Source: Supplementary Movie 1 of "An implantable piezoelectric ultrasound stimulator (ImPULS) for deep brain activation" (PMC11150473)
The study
The authors built a very small, flexible, implantable piezoelectric ultrasound transducer (active element 100 µm across) and test whether its ultrasound affects neurons in mouse brain tissue.

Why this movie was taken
It is the ex vivo test. An acute 250 µm coronal hippocampal slice from an adult C57BL/6J mouse, kept in warmed, oxygenated artificial cerebrospinal fluid, was filmed by two-photon microscopy; the dentate gyrus was targeted. Cells express the calcium indicator GCaMP7f from a virus with a synapsin promoter (green, brighter when calcium rises). Single panel. The red arrow marks a region the authors call ROI 1. The protocol was 60 s baseline, 50 s of pulsed ultrasound (500 kHz, 10 V peak to peak, 1.5 kHz pulse repetition, 50% duty), then 60 s after; on-screen text gives the stimulation state. Recorded at 8.02 frames per second for 170 s, shown at 4x speed. Scale, and the transducer's position relative to the view, are not given.

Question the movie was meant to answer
Does the green calcium signal of cells in the slice differ before, during and after ultrasound, and if so where and when?

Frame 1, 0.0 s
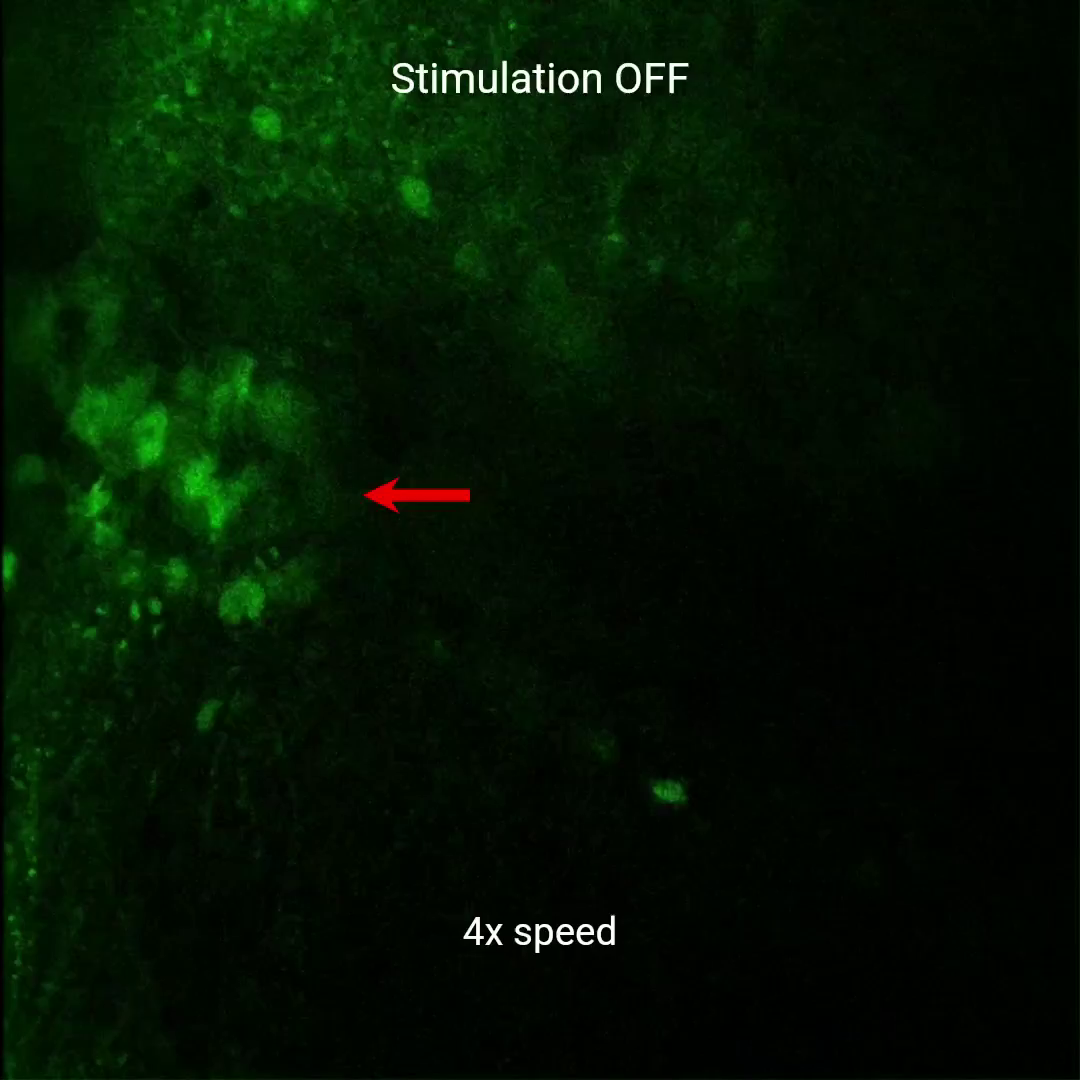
The dentate gyrus is at rest here, in the baseline period before ultrasound. Its principal neurons, the granule cells, normally fire sparsely: they sit near -80 mV under strong interneuron inhibition, receive entorhinal input on their dendrites and send mossy fibres through the hilus to CA3. When a neuron fires, voltage-gated channels admit calcium, and GCaMP7f brightens within a fraction of a second and dims over a second or so as calcium is pumped out. The experiment asks whether pulsed pressure can also raise calcium; in other preparations, proposed routes include mechanosensitive channels, membrane deformation and mild heating.

Reporter-positive cells form a loose cluster of large, partly blurred bodies beside the arrow, with the tissue right at its tip still dim. Elsewhere, scattered somata lie in or near a faintly glowing, grainy felt of neurites, and much of the slice is nearly dark, probably through patchy viral expression or tissue lying out of focus. Cell types cannot be assigned from this view.

Brightness in one frame mixes indicator amount with resting calcium, so the bright cluster need not be active. Some evenly filled cells could be calcium-loaded from slicing injury. Each cell's own baseline is therefore the reference for what follows.

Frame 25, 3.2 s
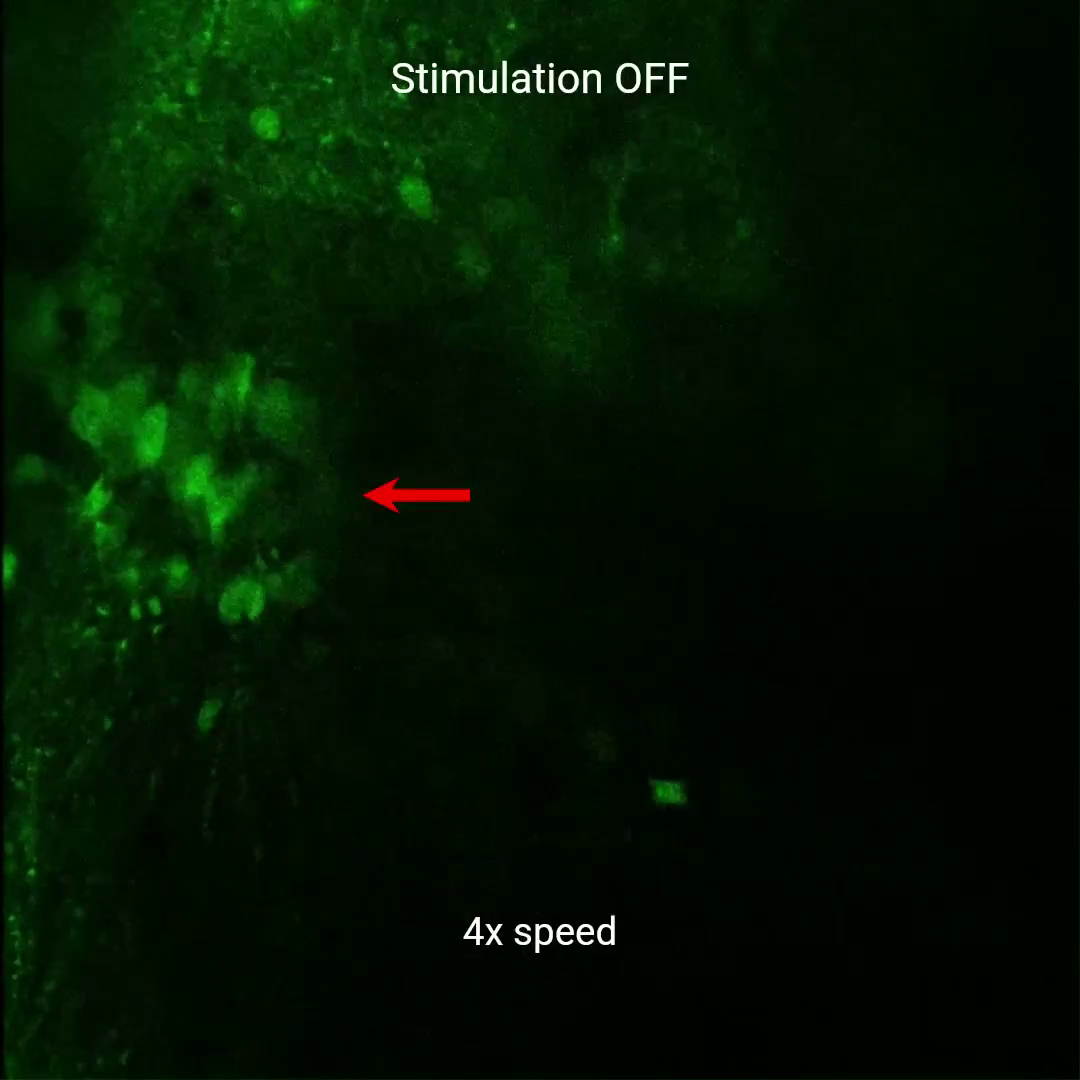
The slice stays quiet through this stretch of baseline. No cell beside the arrow, and none of the scattered neurons elsewhere, shows a calcium rise that stands clear of frame-to-frame flicker, and the tissue at the arrow tip stays dim. That fits neurons sitting below firing threshold, with calcium extrusion balancing leak, although single spikes may raise GCaMP7f too little to see here, and brief events could fall between the sampled moments.

The bright cluster holds a steady glow rather than pulsing. Its brightness is therefore more likely to reflect strong indicator expression or persistently high calcium than repeated bursting, and these frames cannot separate the two. Cells already loaded with calcium would have less room to brighten later.

Thin processes below the cluster are easier to trace now, probably because the image is less grainy rather than because they have filled with calcium. The quiet period so far covers only about 3 s of tissue time, long enough to see a strong burst but far too short to rule out occasional ones.

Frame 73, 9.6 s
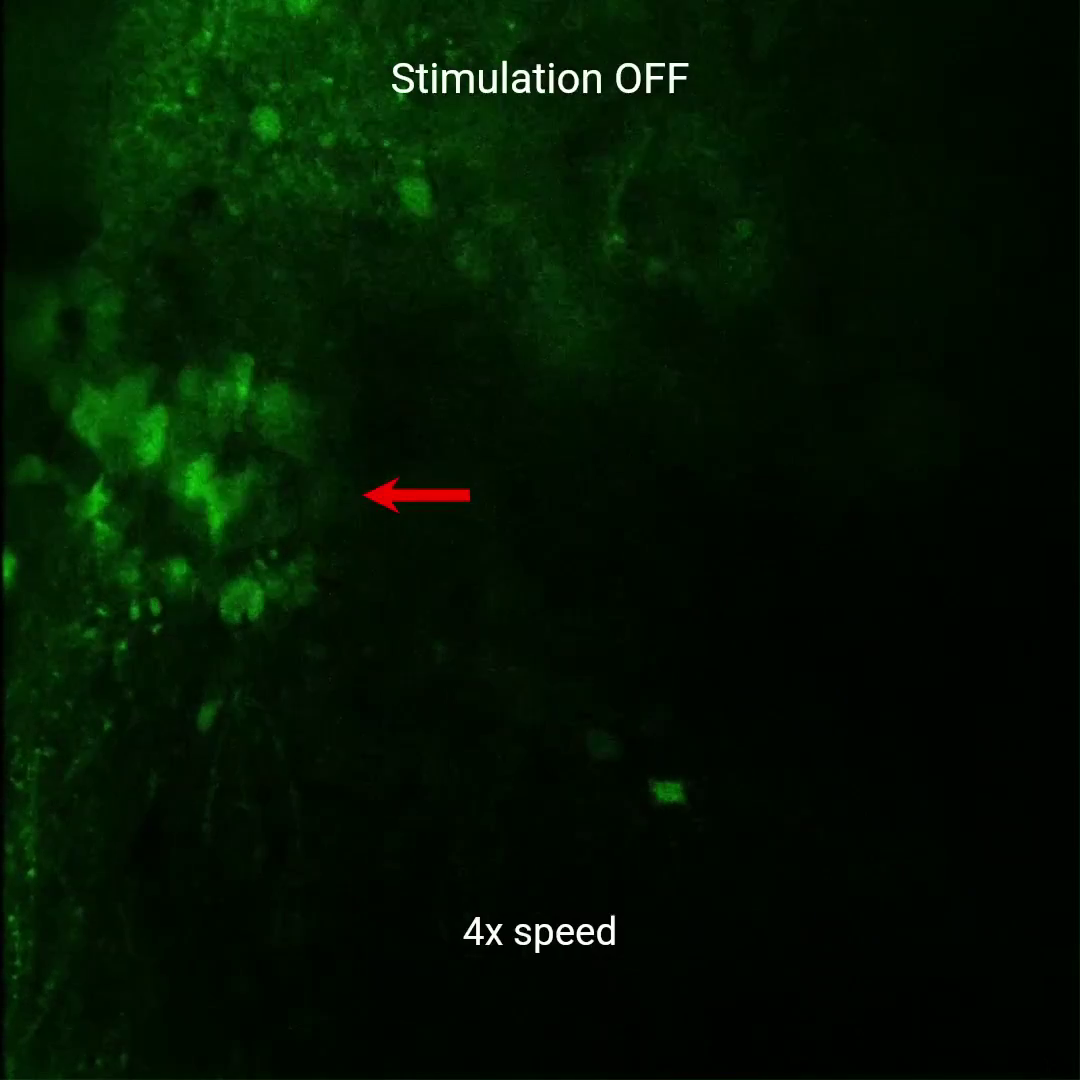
The slice remains at rest, with stimulation still off. The clustered cells beside the arrow keep their individual brightness and outlines, the scattered somata above them hold steady, and the tissue at the arrow tip stays dim. A faint soma next to the isolated bright cell, far below the arrow, is slightly easier to see, but the difference is too close to the flicker to call a calcium rise.

This adds about 6 s, making roughly 10 s of quiet baseline. GCaMP7f signals from short bursts decay within seconds, so cells this steady are probably balancing calcium entry and extrusion rather than firing in repeated bursts, though isolated spikes could go undetected. The lack of a general decline also argues against strong bleaching over this stretch, and the fixed outlines against large focal drift. A clear, sustained rise after ultrasound starts would therefore stand out, although timing alone would not reveal its mechanism.

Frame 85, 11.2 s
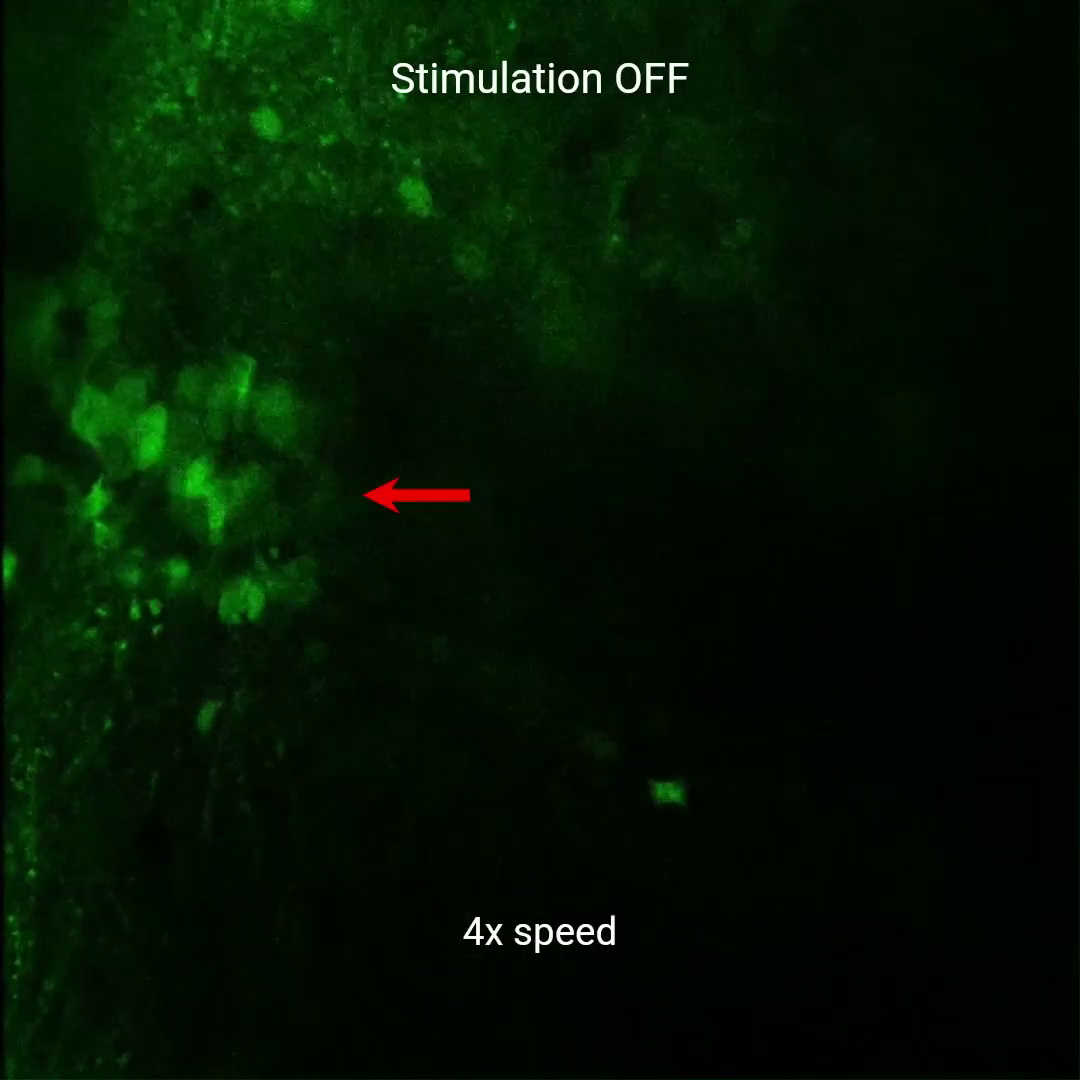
The slice is still at rest about 11 s into the 60 s baseline. The cells beside the arrow and the scattered neurons above them keep their relative brightness, with no sustained calcium rise, and the tissue at the arrow tip remains dim. The clearer edges of some clustered somata probably reflect less image grain, since their outlines have not moved and neighbouring cells do not brighten together.

The faint soma next to the isolated bright cell has dimmed again, so its earlier visibility was not the start of a lasting calcium rise. Flicker or a slight focal change explains it most simply, although a small spontaneous calcium transient cannot be ruled out. Quiet cells also do not mean a silent circuit: subthreshold synaptic input and sparse single spikes could continue without a visible GCaMP7f signal.

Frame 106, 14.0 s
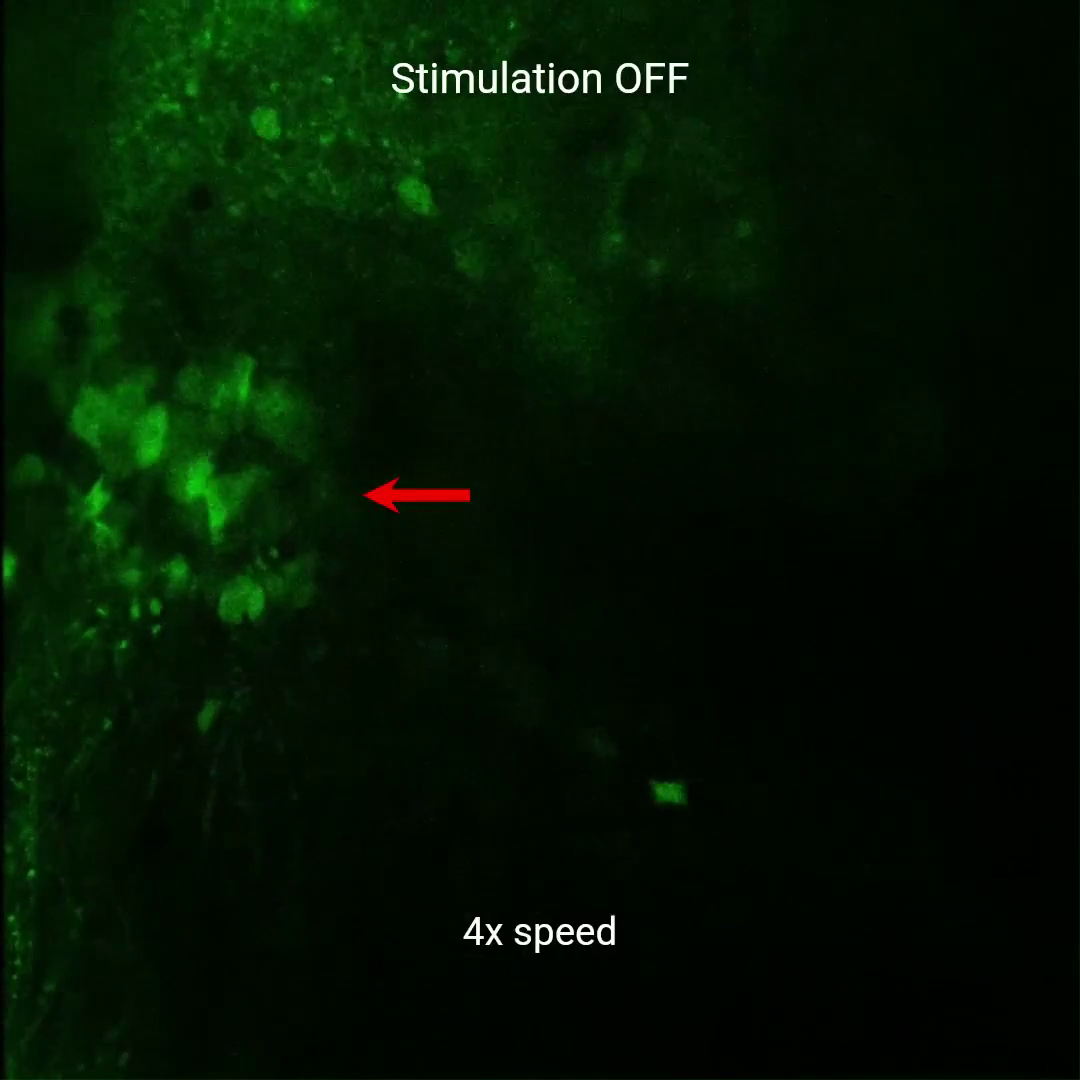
The slice stays at rest to 14 s, about a quarter of the way through the baseline, with no sustained calcium rise in any visible cell. The clustered cells beside the arrow and the scattered neurons above them hold their relative brightness. Small differences in how evenly the central clustered cells appear filled are no larger than flicker, and the tissue at the arrow tip remains dim.

The population shows no shared calcium surge or travelling wave. Slices that have lost inhibition or undergo spreading depolarization can produce such events, so their absence gives no sign of a grossly hyperexcitable network, although 14 s is too short to exclude infrequent discharges. It does not show that every bright cell is healthy, since a damaged, calcium-loaded cell can also look steady.

A stretch this short makes only frequent spontaneous surges an unlikely explanation for any later response; events spaced tens of seconds apart remain possible.

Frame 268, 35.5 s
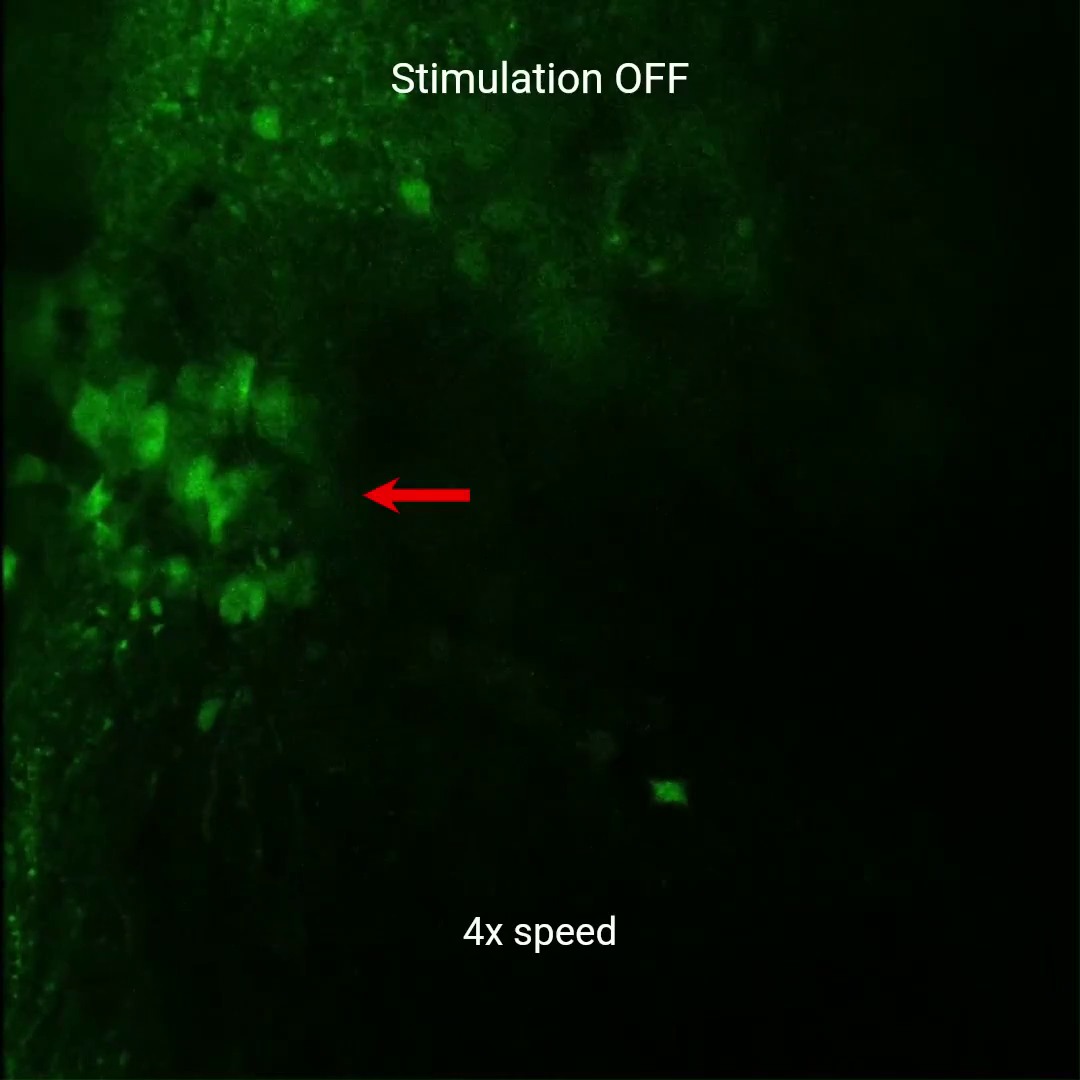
The slice is still at rest, now about 36 s into the baseline, and no neuron shows a calcium transient in these 21 s. The tissue at the arrow tip stays dim and flat, and the faint somata near the scattered neurons and beside the isolated bright cell only flicker.

Slow changes are nevertheless under way before any ultrasound. The brightest soma in the middle of the cluster loses about 6% of its signal while the isolated bright cell gains about 4%, both gradually. Opposite, smooth trends in separate cells are unlike bursts. Bleaching or falling calcium could dim the first, and slowly rising calcium could brighten the second, but a slight creep of the slice through the focal plane would do both.

Elsewhere, the steady brightness suggests calcium entry and extrusion remain balanced, with sparse firing at most. Nothing here yet tests ultrasound, but any later ramp that merely continues one of these trends should not be credited to it.

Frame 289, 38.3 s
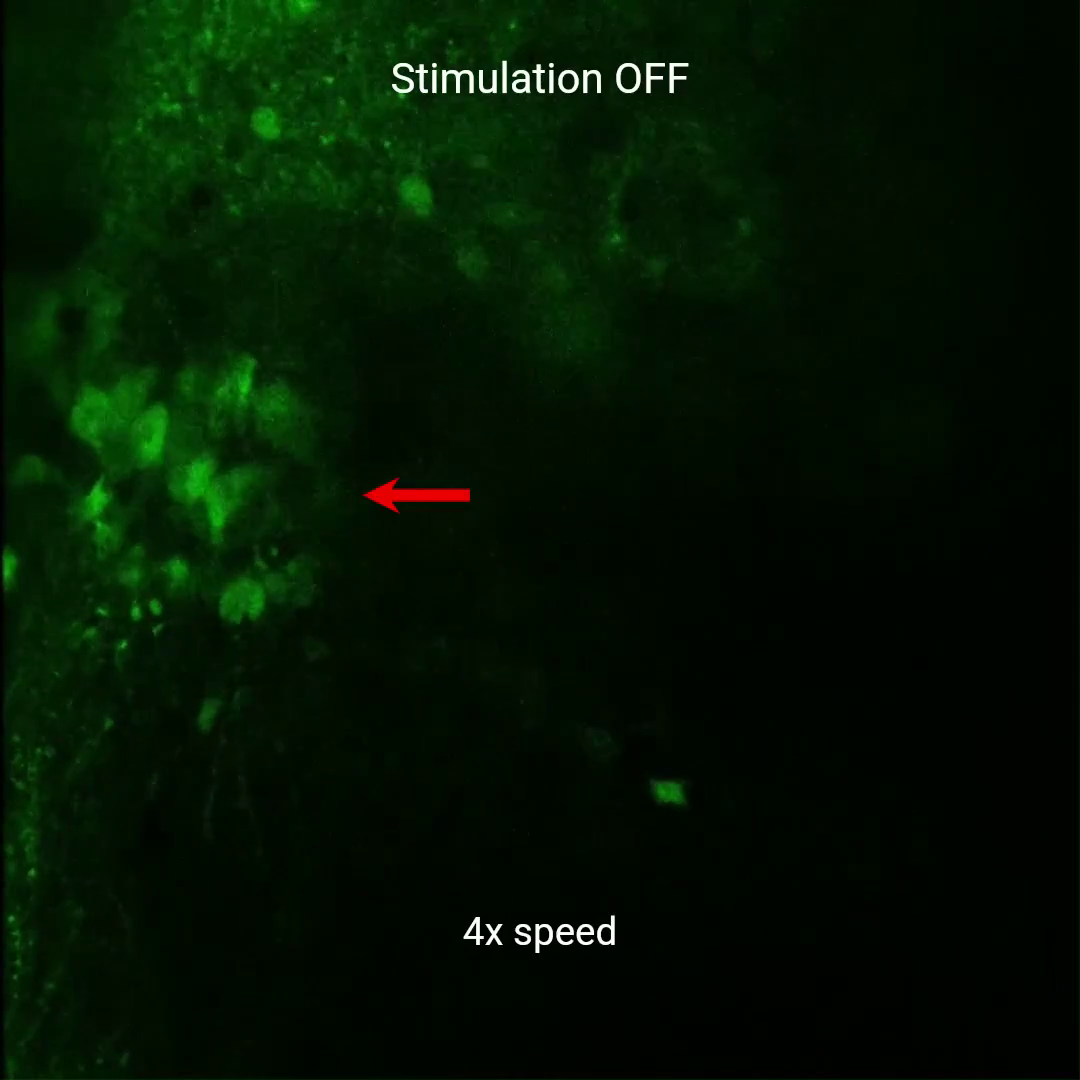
The slice stays quiet at 38 s of baseline, with calcium entry and extrusion apparently balanced in nearly every visible neuron. The clustered cells beside the arrow, the scattered somata above them and the isolated bright cell show no transient over these few seconds, and the tissue at the arrow tip remains dim. Small shifts in the faintest somata and the neurite felt come and go like flicker, so they give no sign of bursting or of activity spreading between cells.

With ultrasound still off, this interval says nothing about the stimulus. It does lengthen the record against which a response must be judged: strong spontaneous bursts, each lasting seconds in GCaMP7f, have not been seen in these cells. Rare events, or single spikes below detection, would still escape.

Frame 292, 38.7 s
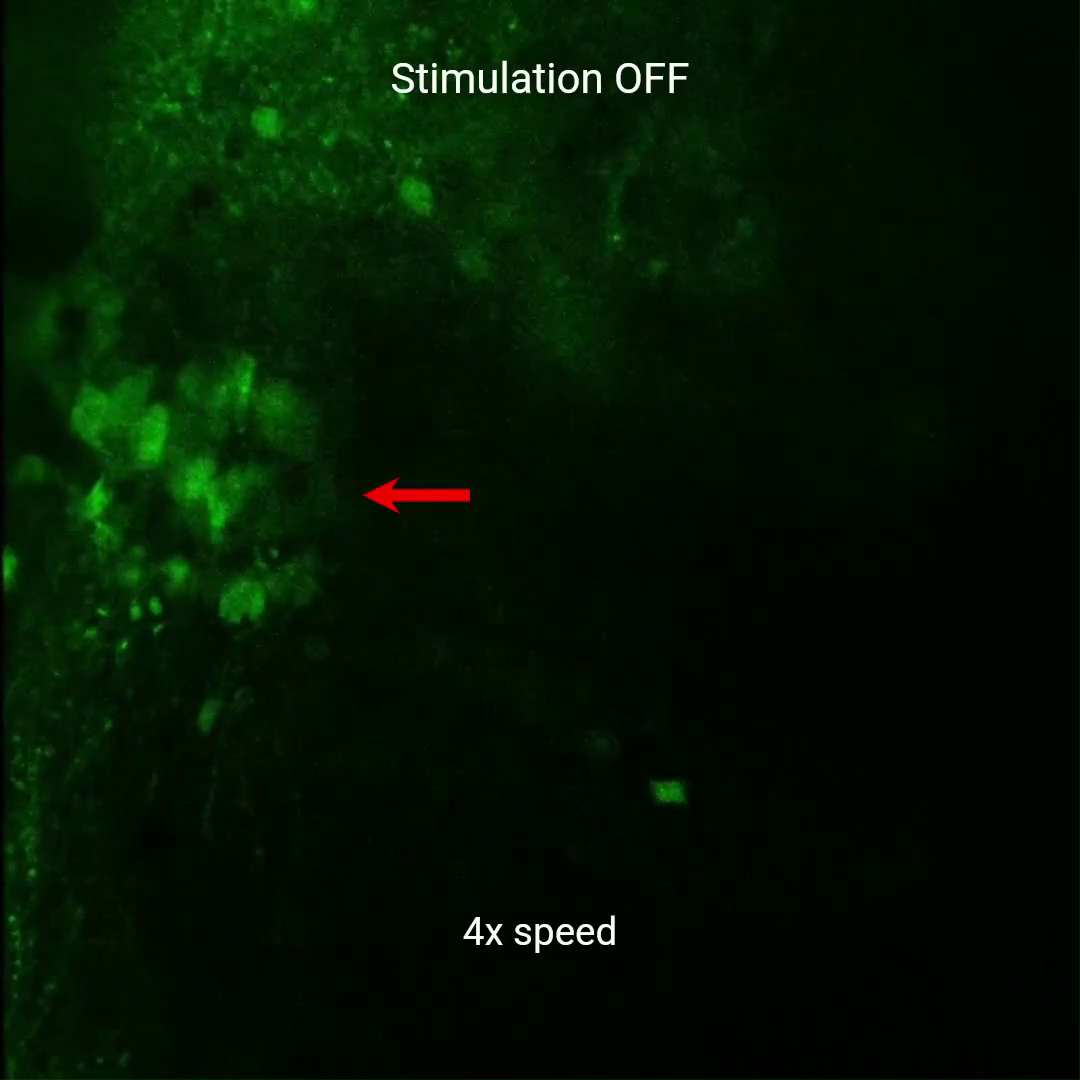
The slice shows no clear calcium response over this short step. The clustered neurons, the scattered somata above them and the isolated bright cell keep their brightness, so calcium entry and extrusion still appear balanced. The step covers only 0.4 s of tissue time, long enough for GCaMP7f to begin brightening after a strong burst, and no cell does so convincingly.

The one place worth watching is the dim tissue between the cluster and the arrow tip, where a dark, rounded area now has a slightly clearer, faint surround. This could be a weakly labelled neuron whose nucleus excludes the indicator, with a little calcium entering its cytoplasm. However, the neurite felt and other faint somata change texture at the same time, so image grain or compression is more likely. A calcium rise there would have to brighten further and outlast this frame.

